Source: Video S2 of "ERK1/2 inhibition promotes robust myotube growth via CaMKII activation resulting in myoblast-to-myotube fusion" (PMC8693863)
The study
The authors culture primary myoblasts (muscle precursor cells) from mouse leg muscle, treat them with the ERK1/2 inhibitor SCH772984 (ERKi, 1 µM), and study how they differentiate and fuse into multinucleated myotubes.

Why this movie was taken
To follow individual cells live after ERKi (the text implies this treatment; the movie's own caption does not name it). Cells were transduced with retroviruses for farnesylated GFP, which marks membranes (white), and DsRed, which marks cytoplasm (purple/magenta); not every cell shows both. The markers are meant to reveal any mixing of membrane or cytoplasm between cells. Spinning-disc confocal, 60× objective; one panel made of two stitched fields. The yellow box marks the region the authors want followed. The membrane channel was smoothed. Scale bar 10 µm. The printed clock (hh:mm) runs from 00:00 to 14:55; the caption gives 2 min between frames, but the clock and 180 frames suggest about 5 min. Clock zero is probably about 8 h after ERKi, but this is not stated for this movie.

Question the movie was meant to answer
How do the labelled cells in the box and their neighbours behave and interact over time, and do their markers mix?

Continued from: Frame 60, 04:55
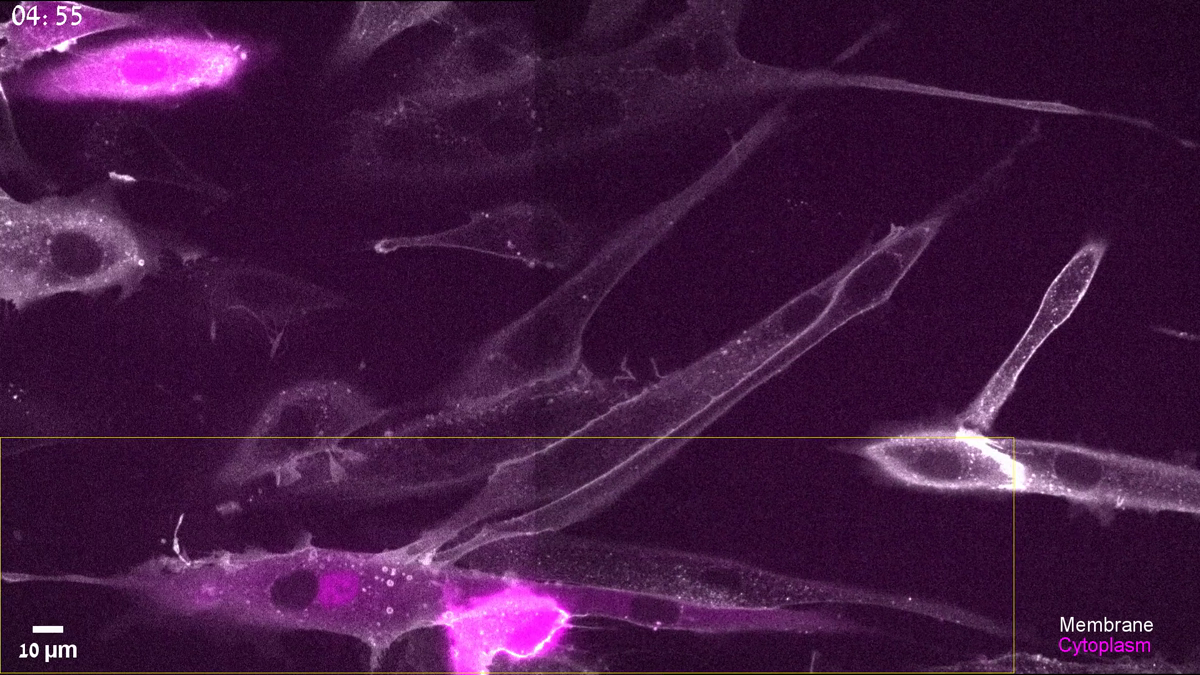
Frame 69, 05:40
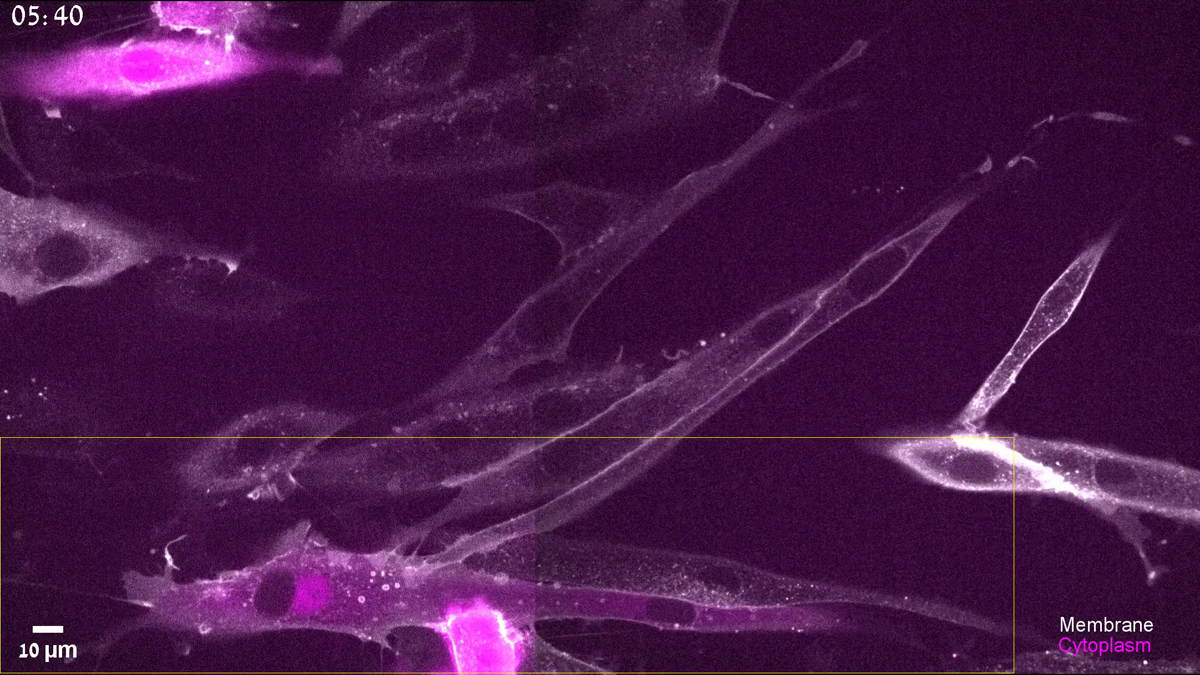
The strongly labelled cell is disengaging from the fused pair, which argues against its having fused during this long contact. Its rear draws in about 15 µm, leaving thin fibres, while its front stays put and its body slides off the pair's lower margin. Its DsRed stays far brighter than the pair's, whose own level does not change once the rising field haze is allowed for.

The newly uncovered stretch shows dim DsRed running without an obvious step between the arm and the GFP-rich half, as expected of one cytoplasm. The DsRed-rich nucleus and the clear nucleus stay touching and move together 5–9 µm toward the far end. The arm's nucleus drifts slightly the other way, so the nuclei are not all gathering. The far end replaces its thin process with a ruffling lamella.

The polygonal cell lengthens its GFP-bright junction, consistent with alignment. Above, the recoiled slender cell resorbs its bulb and extends a new point, while another cell's long process thins and breaks.

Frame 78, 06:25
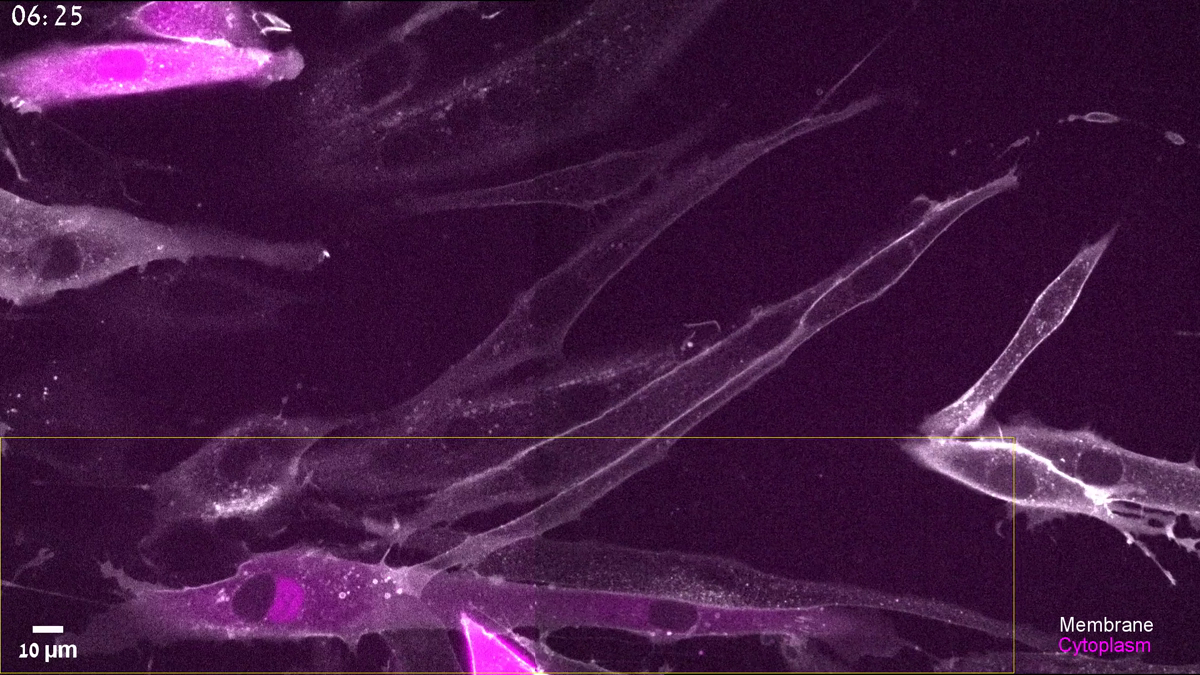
The fused pair is now largely uncovered and reads as one cytoplasm. As the strongly labelled cell slides off it, dim DsRed runs without an obvious step between the GFP-rich body and the arm. The crawling cell briefly pokes a pointed process about 10 µm back over the pair around 05:55, then withdraws it; the DsRed contrast persists, so this renewed contact again shows no detectable mixing.

The pair's clear nucleus and DsRed-rich nucleus shift about 5–10 µm away from the arm and draw closer, the clear nucleus now partly covering the other. They may be stacking, as nuclei can when cytoplasm is shared, but cell movement could also press them together.

The long aligned cells spread a GFP-rich foot onto the pair's shoulder. No DsRed enters them, so this is adhesion so far. Just above, a dim cell gathers GFP-bright puncta and folds along the margin facing the pair, probably ruffling or membrane uptake.

The polygonal cell's thick junction thins to a sharp line as the nuclei on either side draw about 20 µm closer. A boundary still separates them.

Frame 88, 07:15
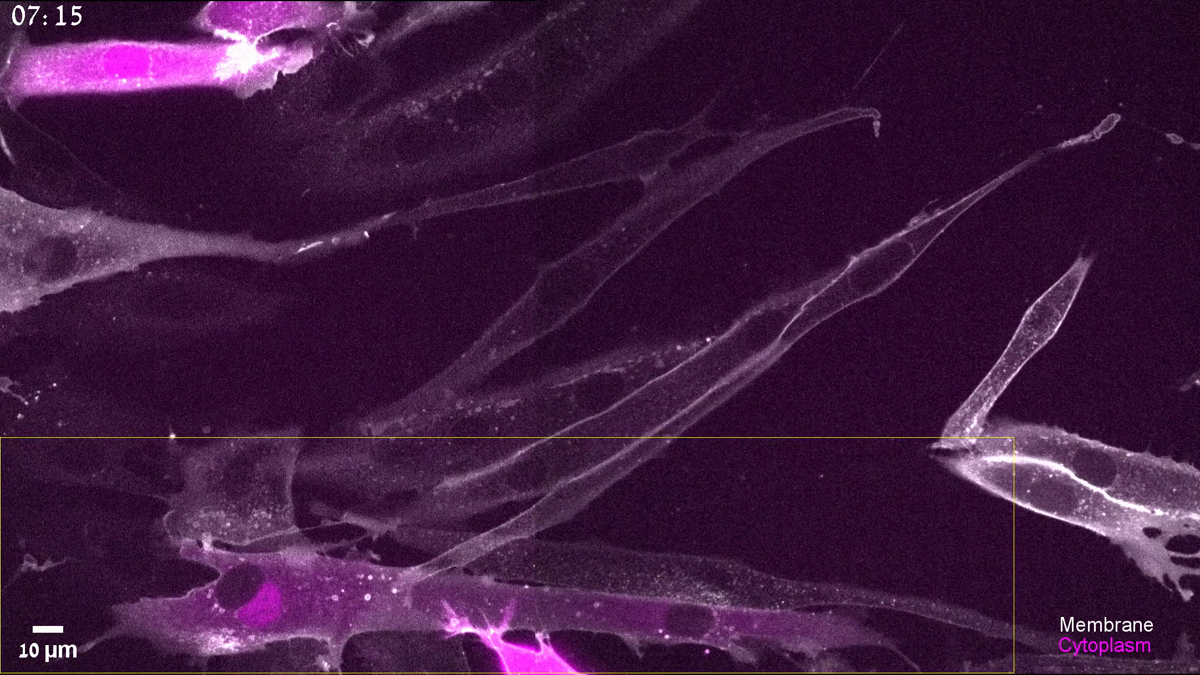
The strongly labelled cell renews contact with the fused pair without detectable mixing. Its tip first pulls back, then from about 07:00 branches into ragged protrusions over or under the pair's arm. The pair's DsRed does not rise around them, so they look like exploration or adhesion, not an open pore.

The pair itself continues to stretch. The DsRed-rich nucleus and adjoining clear nucleus shift together 6–8 µm toward its far end, which ruffles and spreads, while the arm's nucleus drifts about as far the other way.

The dim cell above flattens, disperses its GFP-bright puncta and lays its margin along the pair. It stays DsRed-negative, so this is apposition only.

Elsewhere, two processes meet tip to tip by about 06:50 and GFP collects there, probably as membrane folds. The long aligned cells extend about 35 µm back to their abandoned remnant, perhaps following adhesive traces. The polygonal cell's junction thickens again, so last interval's thinning was not progress toward fusion.

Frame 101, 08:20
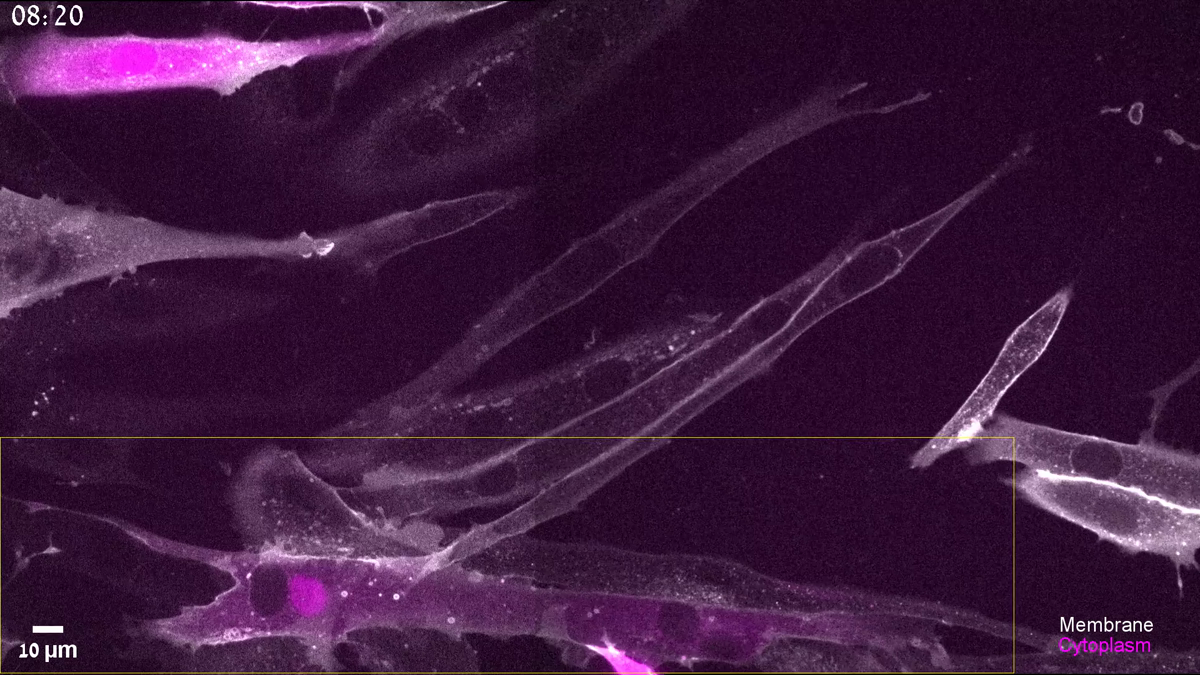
The fused pair has very probably taken in another, unlabelled cell, beside the arm's nucleus. A dark pocket, free of both markers, sits against the arm until 08:05; at 08:10 DsRed fills it, its outline disappears, and a nucleus-sized dark oval lies within the new DsRed next to the arm's own clear nucleus. Filling within one 5 min step fits a pore opening onto a small partner; the arm simply spreading into an empty gap is less likely because it would not bring the second oval. The strongly labelled cell, touching nearby, stays much brighter with a sharp edge and withdraws to a narrow tip, so it is probably not the source.

At the opposite end, by about 07:50 the pair has forked, its DsRed-positive prongs 60–70 µm long curving round a dark, unlabelled space that may be another cell. Its DsRed-rich nucleus and neighbouring clear nucleus reverse about 15 µm toward the arm, separating into side-by-side ovals.

The dim GFP-labelled cell tightens its contact with the pair. It draws in its far corners, rounds and shifts about 15 µm along it, while GFP sharpens into a bright, nearly straight line where they meet. DsRed does not enter it, so no pore is evident. The long cells again lose about 30 µm of tip.

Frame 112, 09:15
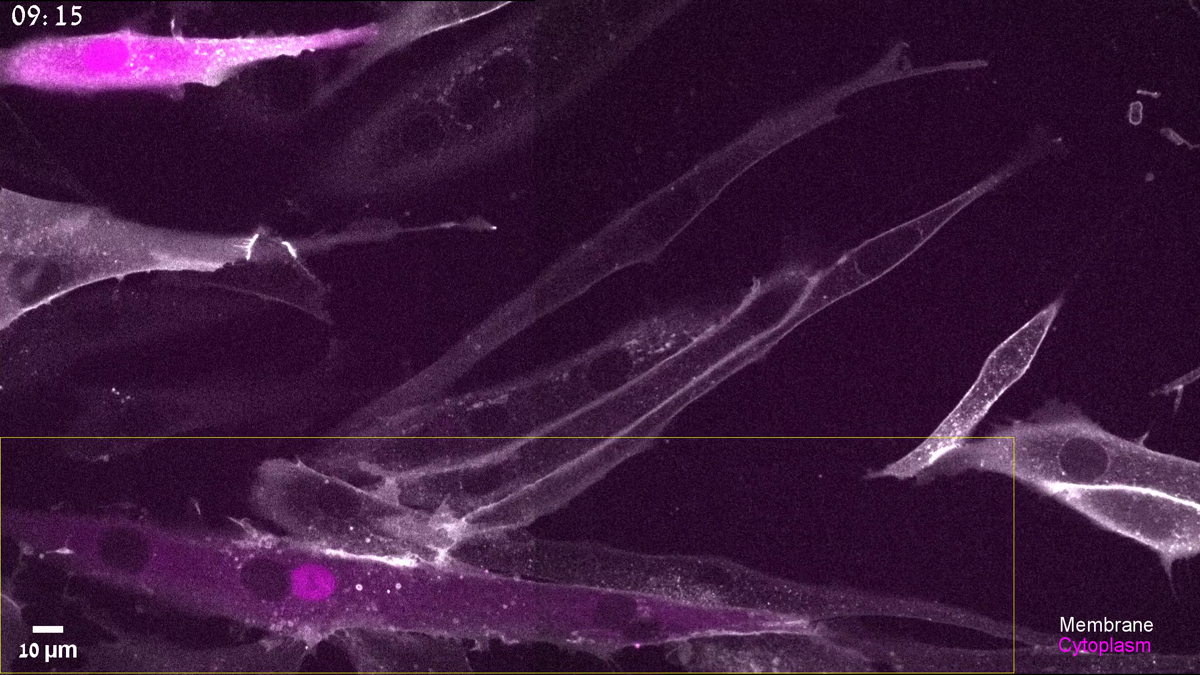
The fused pair has fused with a previously unlabelled cell at its far end. The fork there encloses a dark space until 08:25; at 08:30 DsRed appears across it in a single 5 min step, and by 08:35–08:40 it has levelled off around a DsRed-poor nucleus about 45–50 µm beyond the existing side-by-side nuclei, which stay put. The pair's main body dims slightly in the same minutes, as dilution into new volume predicts. GFP also climbs in the new partner, roughly doubling by 09:15, so its membrane is mixing as well, but far more slowly than its cytoplasm. The fast step suggests a pore that widens quickly; the pore itself isn't resolved.

The syncytium now appears to hold five nuclei: the DsRed-rich one, the clear one beside it, the new far-end nucleus, and two lying together in the arm. The arm retracts about 40 µm, carrying its nuclei about 20 µm inward.

The strongly labelled cell withdraws from view by about 08:40, apparently unfused. The dim GFP-labelled cell keeps its GFP-bright contact but remains DsRed-negative.

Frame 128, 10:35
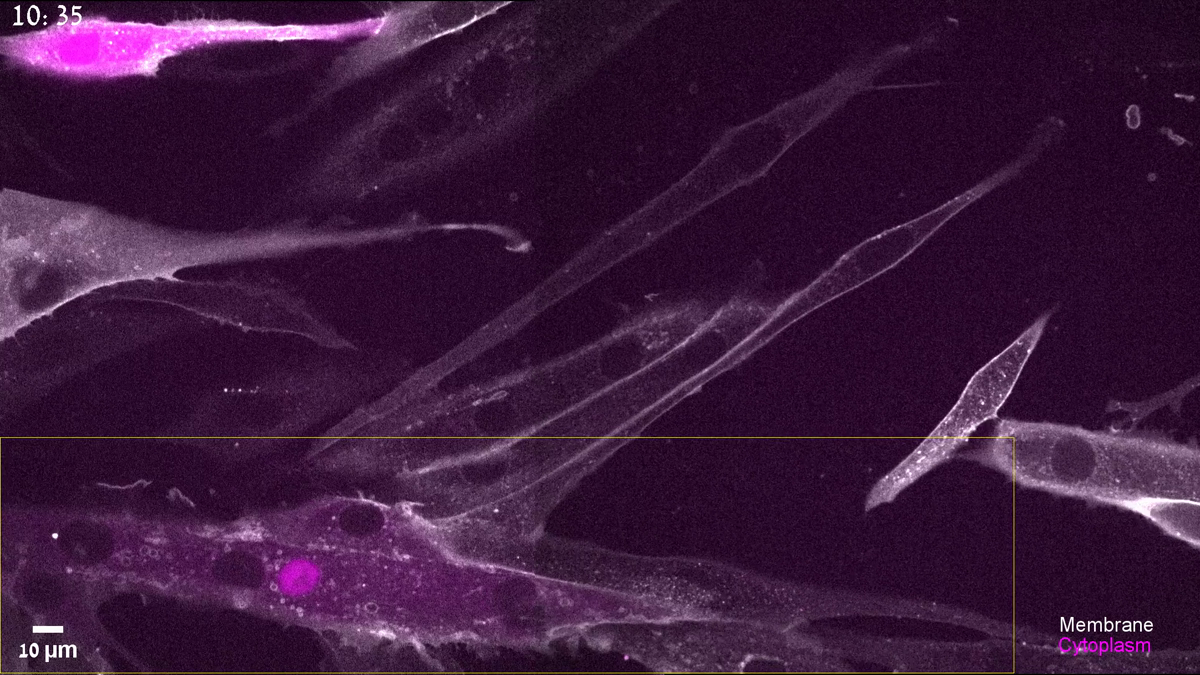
The dim GFP-labelled cell has now fused with the syncytium, so its long GFP-bright contact was a prefusion interface, though the pore is not resolved. The cell is still DsRed-negative at 09:40; DsRed enters by 09:45 and levels off by 09:50 around its clear nucleus. It then flattens into the syncytium, and the bright contact line breaks into patches and short membrane segments.

Just before this, another almost unlabelled cell probably joins at the far end. Between 09:25 and 09:35 faint DsRed appears along it while the adjoining end of the syncytium dims, and its DsRed-poor nucleus is drawn in beside the far-end one by 10:35. Overlap is not excluded. Counting both, about seven nuclei now appear to share this cytoplasm.

The arm shortens by about 40 µm and its nuclei move about 30 µm inward. The far-end nucleus instead shifts about 14 µm outward, toward the newcomer's, so the nuclei are not gathering at one centre. GFP-ringed vesicles multiply in the cytoplasm, perhaps interface membrane being vesiculated as pores widen, or macropinosomes.

The long aligned cells keep their foot against the syncytium but remain DsRed-negative. Elsewhere, the GFP-bright contact between the branched cell and its dim neighbour unzips into tethers, so bright apposition does not guarantee fusion.

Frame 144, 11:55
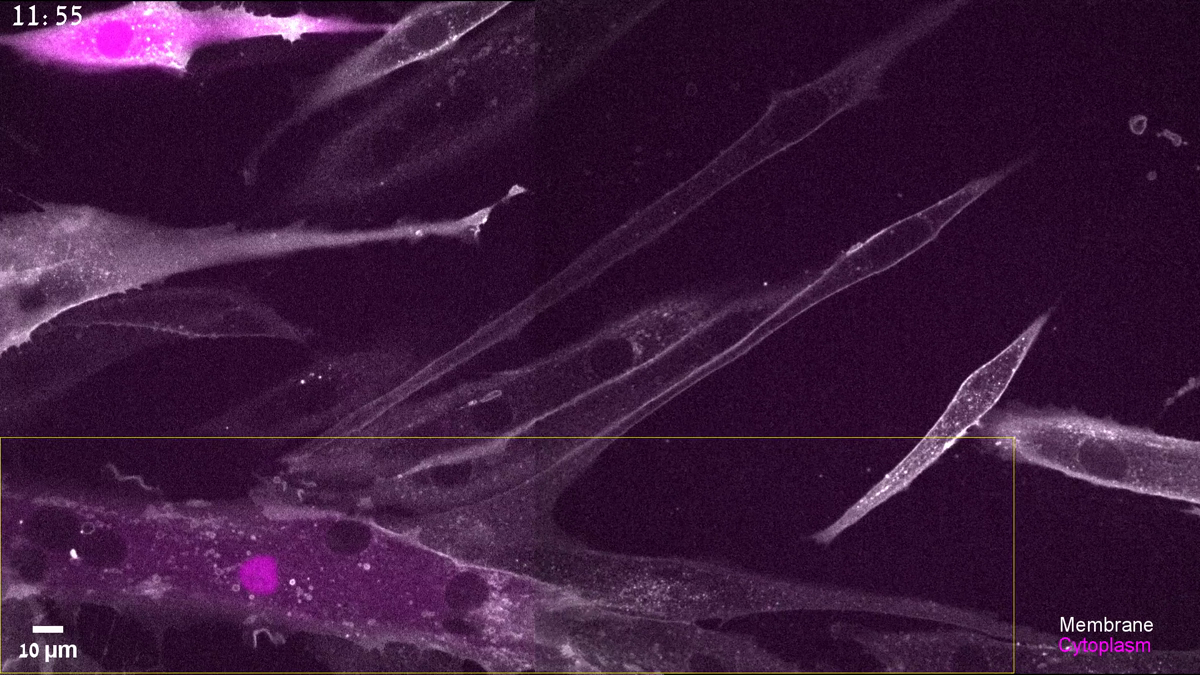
The syncytium is consolidating after its recent fusions. The former dim GFP-labelled partner is no longer separately outlined, its clear nucleus lies in DsRed-positive cytoplasm, and remnants of the interface disperse. At the far end, the small cell that had begun to carry faint DsRed merges fully by about 10:50, its nucleus settling beside the far-end nucleus. No further partner clearly joins. Many GFP-ringed vesicles give way to compact puncta, perhaps as internalized membrane is condensed or recycled.

The nuclei are redistributing rather than converging on one centre. The clear nucleus beside the DsRed-rich one travels about 40 µm to join the far-end group, while the DsRed-rich nucleus follows only about 13 µm. The arm-side nuclei continue inward, another 15 µm. Microtubule motors could drive such unequal movement, though cytoplasmic flow and shortening of the arm are also possible.

The long aligned cells keep a sharp GFP-lined border and remain DsRed-negative, so hours of contact have still not produced detectable mixing.

Elsewhere, a slender GFP-labelled cell lengthens by about 20 µm. Its neighbour retreats, then ruffles back onto its side, making a GFP-bright contact by 11:55; both outlines persist.

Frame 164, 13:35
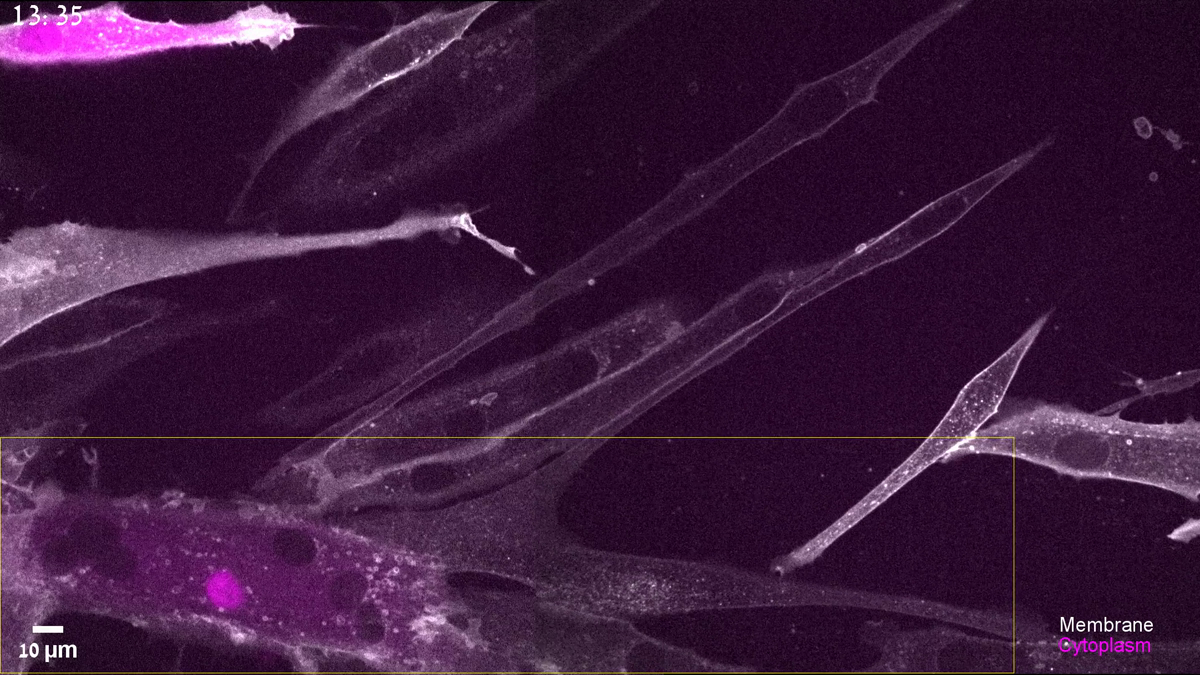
The syncytium is shortening and compacting, with no visible new fusion. Its arm end barely moves at first, then pulls back from about 12:45, at least 30 µm by 13:35. It detaches in places from the dim GFP-labelled cell beyond it, opening gaps crossed by GFP-bright strands. This fits actomyosin contraction breaking weak adhesions. GFP-ringed vesicles and folds crowd the withdrawn end, perhaps surplus membrane being folded or internalized.

The nuclei now do converge. The two arm-side nuclei move inward about 40 µm, the clear nucleus about 18 µm, and the far-end nuclei press into a tight group. About seven nuclei still seem to share this cytoplasm. Because the arm retracts alongside its nuclei, cell shortening may carry them as much as motors do.

At the far end, a GFP-rich cell arrives from about 13:00 and presses a bright, ragged margin against the syncytium. The syncytium's DsRed level holds steady, so this is contact so far. The dim neighbour and the long aligned cells stay DsRed-negative, and a gap opens between them. Elsewhere, the slender cell and its ruffling neighbour broaden their contact, still separately outlined.

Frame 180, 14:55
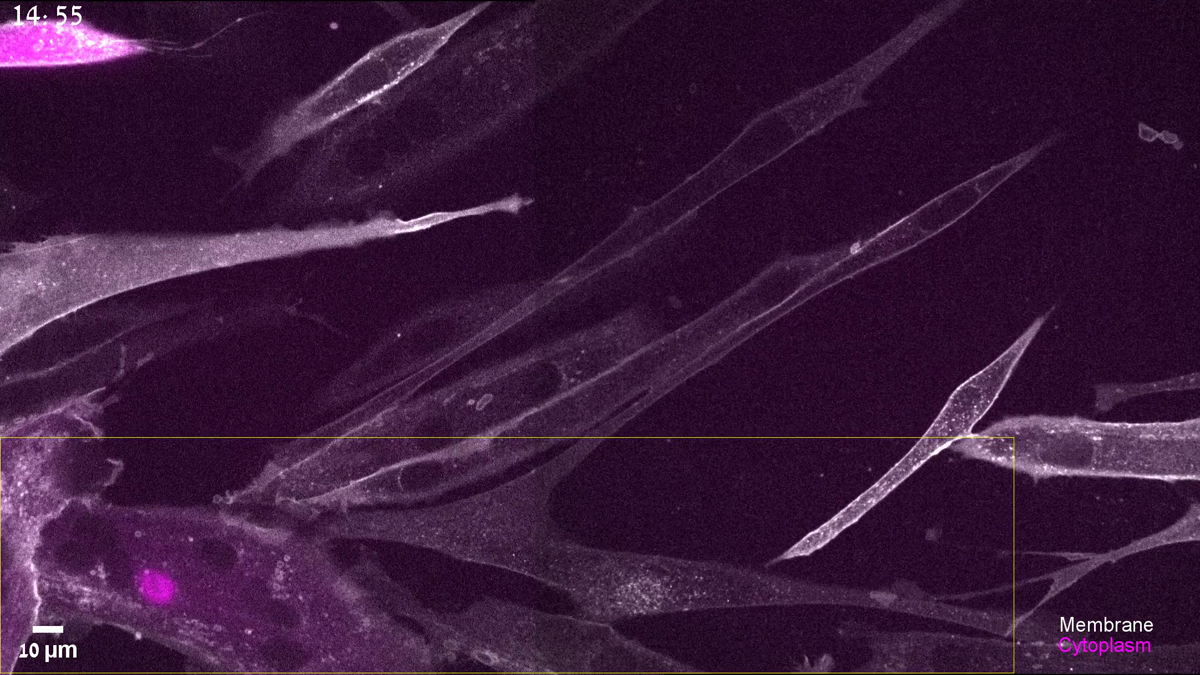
The syncytium probably fuses again, at its far end. Between 14:00 and 14:15 its cytoplasmic DsRed drops by about a quarter and then stays at the lower level, while the DsRed-rich nucleus stays as bright and the membrane GFP does not change. A loss confined to the cytoplasm is what dilution into a new partner would produce; a focus shift should have dimmed the nucleus too. The likely partner is the GFP-rich cell pressing on the far end: its own DsRed rises from near background to about the syncytium's new level, as in the first fusion. Its GFP-bright, jagged border persists, and most of it lies out of view, so overlap, or another partner beyond the field, is not excluded.

The syncytium keeps compacting. Its arm end withdraws roughly another 30 µm, uncovering a dim GFP-labelled neighbour and widening the gap to the cell beyond. The DsRed-rich nucleus and the clear nucleus beside it move about 20–25 µm toward the far-end group, so the nuclei crowd together; contraction could account for much of this. GFP-ringed vesicles become fewer, perhaps as retrieved membrane is recycled or degraded.

The long aligned cells stay DsRed-negative. A separate DsRed-bright cell retracts its ruffled front about 45–50 µm, leaving fibres. Fusion thus remains selective among many contacts.

